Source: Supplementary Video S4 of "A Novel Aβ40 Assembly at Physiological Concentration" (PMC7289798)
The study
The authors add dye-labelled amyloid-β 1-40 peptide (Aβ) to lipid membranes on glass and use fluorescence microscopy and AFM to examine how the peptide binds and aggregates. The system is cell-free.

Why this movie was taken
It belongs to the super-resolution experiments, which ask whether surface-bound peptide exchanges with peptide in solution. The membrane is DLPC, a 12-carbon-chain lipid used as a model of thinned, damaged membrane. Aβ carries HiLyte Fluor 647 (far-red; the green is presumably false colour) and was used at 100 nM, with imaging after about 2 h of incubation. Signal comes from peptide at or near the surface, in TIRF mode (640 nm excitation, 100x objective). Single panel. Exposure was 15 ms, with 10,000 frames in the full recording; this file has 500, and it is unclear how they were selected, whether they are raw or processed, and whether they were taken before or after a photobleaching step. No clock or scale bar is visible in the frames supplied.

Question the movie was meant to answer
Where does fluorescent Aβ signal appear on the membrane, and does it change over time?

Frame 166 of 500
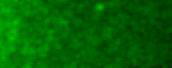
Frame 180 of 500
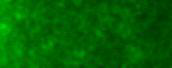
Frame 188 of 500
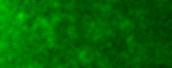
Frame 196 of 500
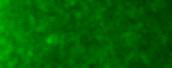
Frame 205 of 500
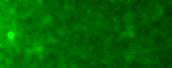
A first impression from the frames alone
The loops seem to hold Aβ longer, not only attract more of it. Seen (notes): signals on the larger loop last several exposures at 113-115, 156-161, 205-208, 299-303 and 313-316, while most of the strongest off-loop flashes (59, 68, 166, 241, 260, 317, 326, 435) last one. The legend explains where peptide deposits but not for how long. Inference: a slower off-rate at the rim, rather than only a higher landing rate, would produce the enrichment. Dye blinking and repeated landings at one point could imitate a long hold, and the haze makes weak ends of a signal hard to call.

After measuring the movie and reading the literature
Rims catch more Aβ; longer hold not shown
In one movie with two loops, amyloid-β signal at the loop edges is several times stronger than on the surrounding membrane surface, but signals that outlast one frame fade at about the same pace in both places, so a longer hold at the edges is not shown, although a difference of up to about twofold cannot be excluded.

When amyloid-β collects at the edge of a membrane patch, it may land there more often or leave more slowly. The first reader saw rim spots lasting several frames while strong flashes elsewhere lasted one, and inferred slower leaving. The decisive tests, an immobilised-dye control and the raw 10,000 frames, cannot be run here.

The raw impression is partly right. All 8 listed off-loop flashes last about one frame. Rim spots more often last three frames or more: 18 of 185 against 12 of 379 (p=0.002), and bright spots two or more: 8 of 23 against 1 of 25 (p=0.009). But the list is selective. The longest bright event, around frames 225-231, is off-loop and missing from it; frame 241 lies inside the larger loop; and 3 of 5 rim runs flicker, move or are interrupted.

The comparison is also unequal. Off-loop spots are about as dense as in the loop interior (58 versus 53 per 1000 pixels), where brightness has almost no frame-to-frame memory. Most off-loop spots are therefore probably noise or very brief flashes.

I measured how fast brightness memory fades, which one-frame events do not affect. The ratio is 0.48 on the two rims and 0.50 off them; difference -0.02, interval -0.22 to 0.17. Injected dwells of 1.35, 2 and 3 frames read 0.49, 0.61 and 0.71. None of five rim sectors differs significantly, though the right side of the large loop has a borderline longer tail. The brightness-normalised lagged signal is about four to six times higher on rims.

A simulated ring with dwell 1.35 frames and extra brief flashes gives 27-28% of spots lasting two or more frames and 10% three or more; the real rims give 30% and 10%. A simulated 2.5-frame dwell gives similar counts, so run lengths cannot decide, and the simulation makes too many bright spots. The case rests on the decay ratio.

Seen: more signal at both rims, without detectably slower decay. Untested: why, and whether unbinding or dye bleaching sets the lifetime. A rim dwell up to about twofold longer is not excluded (inference), and the 500 frames may be a subsample.

The paper reports edge enrichment, exchange and undocking but no dwell times; Figure 4 and Supplementary Figure 6 show these loops as accumulated positions. Slower unbinding on curved membranes is published for endophilin. This movie does not show it for amyloid-β. No other movie opened has the time resolution.

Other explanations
1. Slower off-rate at the rim (first reader). FOR: longer raw runs (18/185 vs 12/379 at >=3 frames, p=0.002; 8/23 vs 1/25 bright, p=0.009); right-side borderline tail. AGAINST: equal decay for both rims; at most about twofold, which alone would not give a 4-6-fold enrichment. About 15%.

2. Dye bleaching or blinking sets the lifetime everywhere, hiding a real difference. FOR: similar time constant on and off; ~2 kW/cm2 stated. AGAINST: no control; one off-loop event lasts 5-7 frames, though a multi-dye aggregate could. Untested; about 40% that it contributes.

3. Crowding or repeated landings at rim hotspots. FOR: 156-161 flickers, 299-303 moves; chance run length 1.25 on the large rim vs 1.14 off at z 4-5. AGAINST: 205-208 is a real hold; observed 1.47 exceeds 1.25. About 60% that it contributes.

4. Bright one-frame flashes are aggregates crossing the lit layer anywhere, separate from binding. FOR: similar bright-event density off-loop and in the interior; 12 of 13 off-loop events with z>8 are one-frame. AGAINST: identity unproven. About 60%, compatible with the best explanation.

5. Codec, drift or repeated frames. AGAINST: near-zero interior covariance, no drift, no duplicates. <3%.

6. The 500 frames may be subsampled from 10,000, so a frame may not equal 15 ms. Not excluded; changes the time unit, and would make dwell statements apply to slower events.

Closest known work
Nearest opened for the observation: PMC7289798 (source): same loops, edge enrichment and exchange; no dwell comparison. What is left as new is only a null: no detectable rim lengthening in one 500-frame file.

Nearest opened for the mechanism: PMC9091223: endophilin N-BAR, stopped flow; k_off falls as vesicle curvature rises, while the k_on trend is explained by diffusion. Same question; different protein and method, and an off-rate effect that this movie does not show.

PMC3162019 (passages opened): HiLyte 647 Aβ40 oligomers on live cells, mostly immobile over several seconds; no edge comparison.

PMC12735085 (passages opened): Pep-1 prefers POPC patch boundaries by AFM; no kinetics.

PMC7036922, PMC5372363, PMC8911190 (abstract openings only): Aβ aggregation on membranes or surfaces at nanomolar concentration.

Nine searches found no on/off-edge dwell measurement for Aβ; the search covers titles and abstracts only.

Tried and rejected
- Run-length counts as a dwell test: simulated dwell 1.35 and 2.5 frames give similar counts.
- First rate-only simulation without short flashes: 35-40% >=2 frames and 11-15% >=3, but event density 101-114 vs 177 per 1000 px and bright class 55-57% vs 35%; replaced by a check.
- Linking of strict maxima: nearly all tracks one frame at every threshold, though the large rim exceeded off-loop in most settings (for example >=2 frames 0.092 vs 0.031 at z 2.5, shuffled 0.040 vs 0.020).
- Excess variance: off-loop noise reference circular, ratio undefined.
- Off hotspots vs flat surface 0.54 vs 0.45, no interval, no claim.
- Spot size: FWHM 5.4-8.7 px both on and off rim, not separating.
- Uninjected fake ring off-loop has small covariance (1.4) with ratio ~0.77, so simulated ratios are slightly raised by the background.

